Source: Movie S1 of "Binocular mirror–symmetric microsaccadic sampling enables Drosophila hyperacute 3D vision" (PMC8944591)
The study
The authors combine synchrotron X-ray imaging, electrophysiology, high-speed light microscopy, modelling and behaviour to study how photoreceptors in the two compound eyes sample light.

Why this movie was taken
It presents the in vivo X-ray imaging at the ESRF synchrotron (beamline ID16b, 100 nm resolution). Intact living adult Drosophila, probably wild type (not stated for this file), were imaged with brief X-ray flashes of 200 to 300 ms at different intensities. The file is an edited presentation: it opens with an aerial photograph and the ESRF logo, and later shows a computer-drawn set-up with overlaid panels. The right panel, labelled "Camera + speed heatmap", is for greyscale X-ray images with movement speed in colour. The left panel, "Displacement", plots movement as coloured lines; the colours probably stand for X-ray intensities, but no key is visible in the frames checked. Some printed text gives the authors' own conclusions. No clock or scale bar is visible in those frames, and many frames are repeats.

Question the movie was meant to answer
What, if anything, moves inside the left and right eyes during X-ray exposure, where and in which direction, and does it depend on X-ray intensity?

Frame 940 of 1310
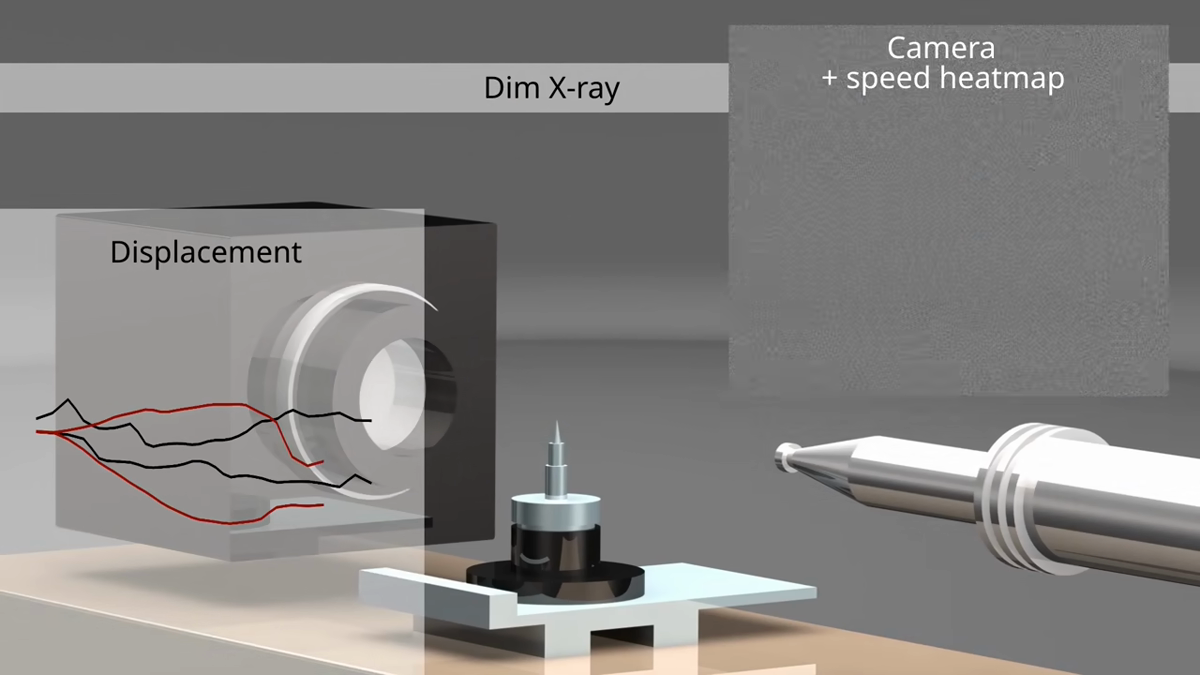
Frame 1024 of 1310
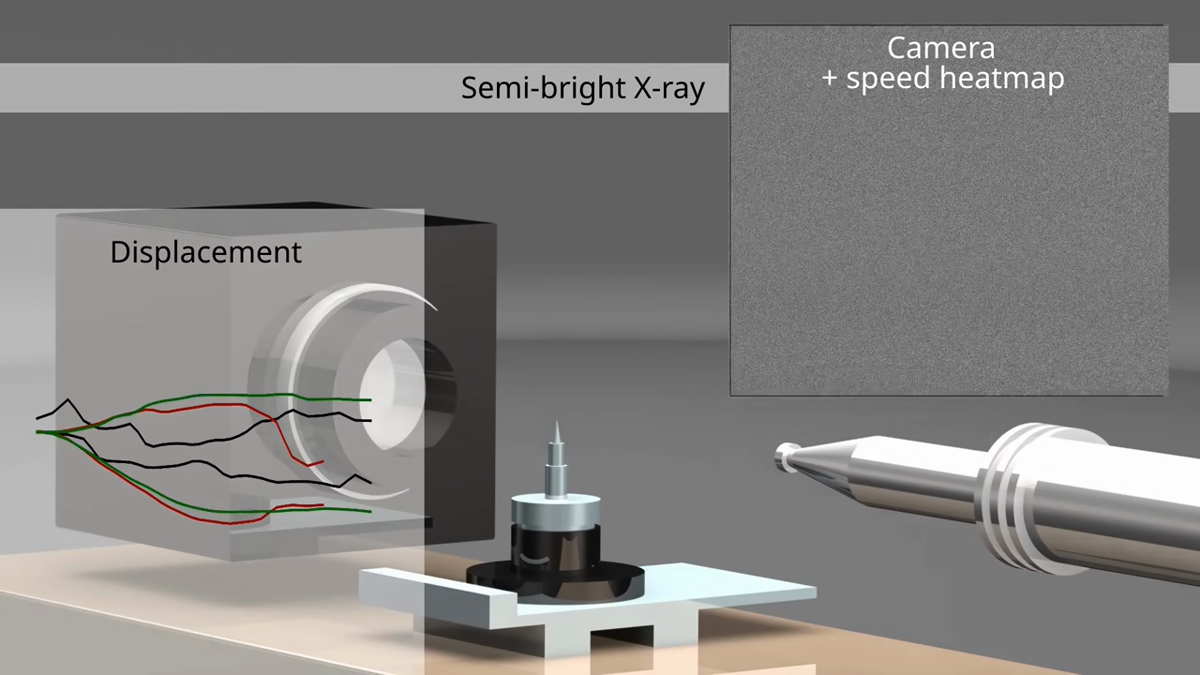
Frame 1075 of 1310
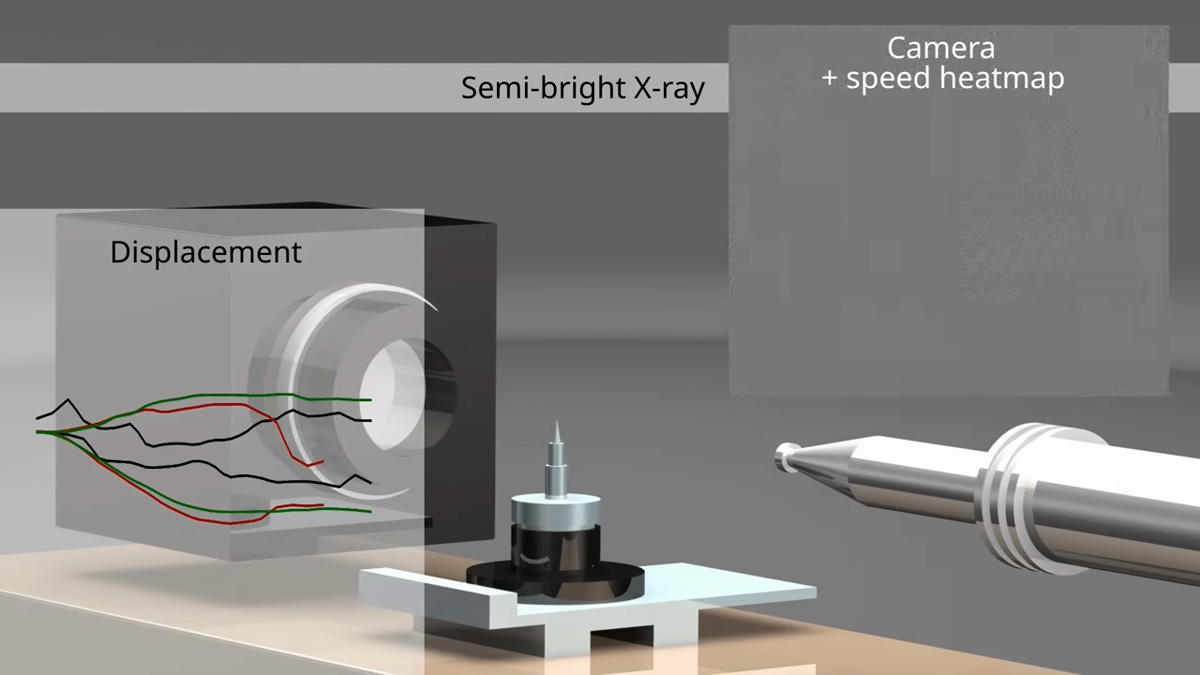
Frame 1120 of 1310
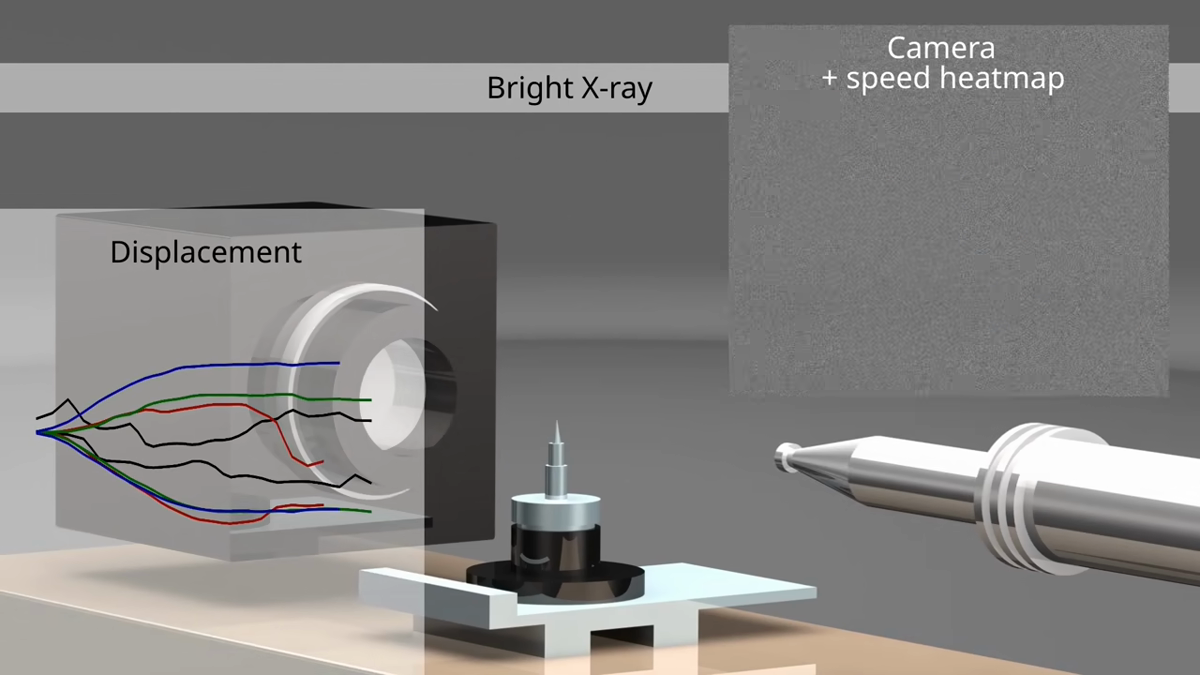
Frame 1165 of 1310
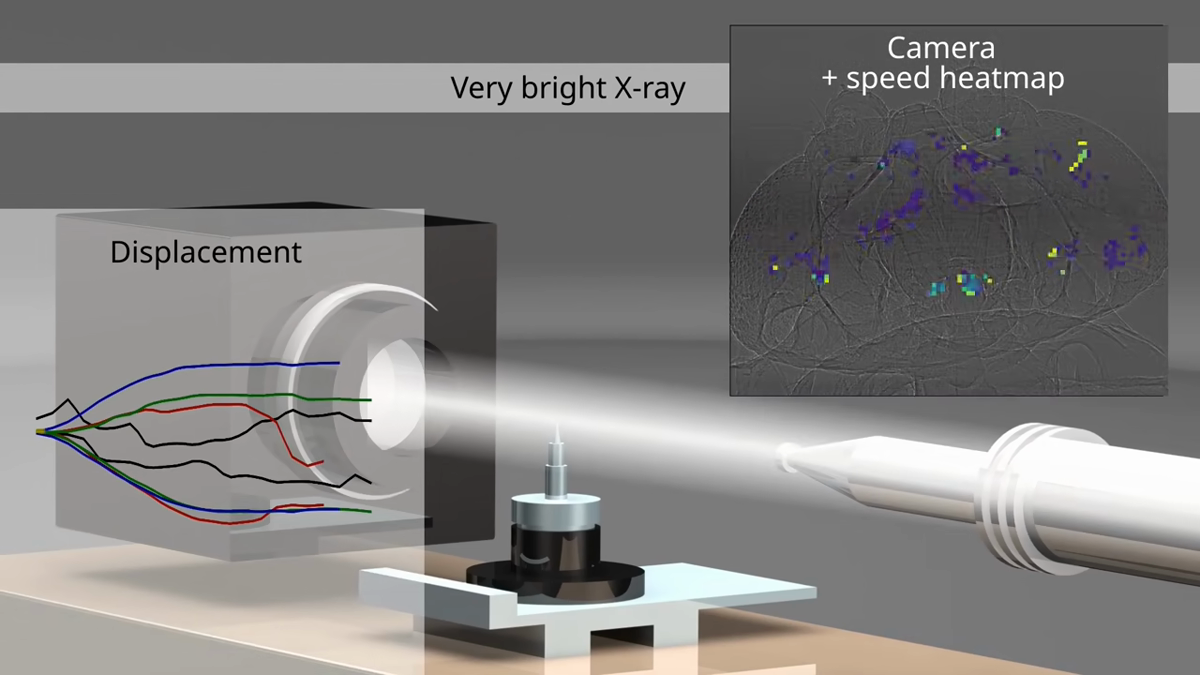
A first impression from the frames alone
One eye's response has nearly the same onset lag, slope and size from dim to very bright, as if nearly all-or-none. Seen: the four stronger averages in this direction almost overlie each other from origin to plateau. After a short flat start of roughly a twentieth of the sweep, they rise with nearly one slope and level off about halfway. If a full sweep lasts the stated 200-300 ms, the lag is very roughly 10-20 ms. Known: fly phototransduction normally speeds up and shortens its latency with intensity until it saturates. Inference: either this eye is already saturated under the dim beam, or the movement is limited by something stereotyped downstream, such as tissue mechanics or a triggered muscle pull. This bears on mechanism more directly than plateau size does.

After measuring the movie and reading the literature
One fly eye moves alike across X-ray brightness
In what appears to be one fly, one eye's light sensors swing about as far and as fast under a dim X-ray flash as under a very bright one, while the other eye's swing roughly doubles; the paper's own graph appears to show this already, but its text does not discuss it.

The cause of this finding could not be tested: beam flux per label, raw traces and mutant two-eye recordings from this beamline were not available, and the one other X-ray movie does not repeat it.

Photoreceptors in the fly eye shorten when light, or here X-rays, drives phototransduction, and swing towards the front of the head. A brighter flash normally gives a larger and faster swing until it saturates. The first reader noticed that in one eye four labelled X-ray levels give almost the same curve.

That is correct for 4 of 4 stronger levels, in one of two eyes of apparently one fly. From dim to very bright the mean plateaus at 90, 79.5, 78.5 and 72.5 pixels, half-rise is 64, 63, 56 and 63 ms, and peak slope 1.07, 0.89, 0.89 and 0.86 px/ms. Individual traces agree. The trend is slightly downward. Equal latency holds only to about one 10 ms frame.

In the same flashes the other eye graded: 28, 37.5, 67.5 and 63.5 pixels, lagging its partner by about 9 and 19 ms at the lower two levels and not at the higher two. Mistracked traces exaggerate its growth; the main bands grow about 1.5-fold.

Against generality, Movie S2 shows movement growing from about 32 to 174 pixels, with rise speed still increasing when plateaus nearly match, and receptor voltage graded in 5 of 5 wild-type flies. Heat-map coverage of the image-left eye also varied with level.

'All-or-none' is therefore not established. The likeliest account, at about even odds, is that this eye was already near its ceiling at the dim level. It does not explain the larger dim response or the constant speed, and needs a roughly 15-fold sensitivity difference between eyes (my estimate, from a simple saturation curve). A same-direction movement added to both eyes at low flux fits the opposite trends. I looked for a whole-head shift: none was seen sideways, though a synthetic 0.3-pixel shift was recovered. The same method missed known movement in one eye, so a retinal-muscle movement stays open. Measurement bias in dim images also stays open.

The result is in the paper. Fig. 1D, apparently the same data inverted, shows 'left eye' means lying together, palest on top, and a graded 'right eye'. The text says movement increases with intensity, and the SI that intensity-independent size and speed, its signature of muscle drive, was 'never' seen. What remains new is only that mismatch, in what appears to be one animal.

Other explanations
A. Mirror-symmetric movement plus a same-direction movement of both eyes that shrinks with intensity: 15%. The mirror part is 59/58/73/68 px and the common part 31/21/5.5/4.5 px, which fits the opposite trends; but this is arithmetic, not a measurement. TEST RUN: between early and late X-ray frames the mid-head shifted 0.02 px or less in x and the front of the head about 0.02 px at all four levels, while a synthetic 0.3 px shift was recovered. A whole-head sideways shift is therefore not seen and is disfavoured. Limits: video compression may freeze static detail; the biological positive control failed in the image-left eye (about 0 px even at bright, where the heat map shows motion), because fixed lens edges dominate. A conjugate retinal-muscle movement under still lenses is not excluded. One contrary reading: mid-head y was 0.10 px at very bright. B. Measurement effects (low contrast in dim images, directionless displacement, ROIs placed where motion was visible, scaling by 4, mistracking): 25%. Smooth, agreeing lower traces speak against a large effect there. C. Stereotyped, nearly all-or-none drive (triggered muscle pull or mechanical stop): 10%. FOR: intensity-independent size and speed is the paper's own stated signature of muscle drive. AGAINST: the partner eye is graded; norpA eyes do not move and hdc eyes, without synaptic output, do, both at DESY and not in this file. A stop would limit size but not equalise speed.

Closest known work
PMC8944591 (source, opened) is nearest: the same curves seem to be in Fig. 1D, and saturation in Fig. 2H. Left over as new: only the remark that one eye's speed and onset hardly change while its partner's do. PMC5584993 (opened in part): rhabdomere movement is sigmoid with log intensity, larger and faster with brighter flashes, and varies between trials and flies; visible light, one ommatidium at a time, no two-eye comparison in the passages read. PMC8894348 (opened in part): mirror-symmetric microsaccades; no intensity series in the passages read. PMC10103069 (opened by keyword, reference list only, plus abstract): retinal muscles move the retina; bears only on the muscle rivals. PMC5472182 (abstract only): photoreceptor calcium signals saturate, latency 10-25 ms.

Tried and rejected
Exact latency comparison: limited by 10 ms frames, 3-frame smoothing and start-frame choice. Heat map as a speed measure: too noisy, colour scale unknown, used only for coverage; image-left coverage was not flat (0.84/0.61/1.67/1.15), which does not support intensity independence. Direct image tracking: synthetic shift recovered, no whole-head sideways shift, but it did not recover the known motion in the image-left eye, so it says nothing about retinal movement; image-right gave 0.03/0.03/0.12/0.10 px, graded. First extraction cropped the upper bright curves and was redone. Thin traces are not independent repeats: the same outliers recur at each level, so they are probably the same windows (inference). Movies S3-S10 not opened; their descriptions do not mention X-rays. A search for left/right asymmetry returned nothing nearer than this group's papers.

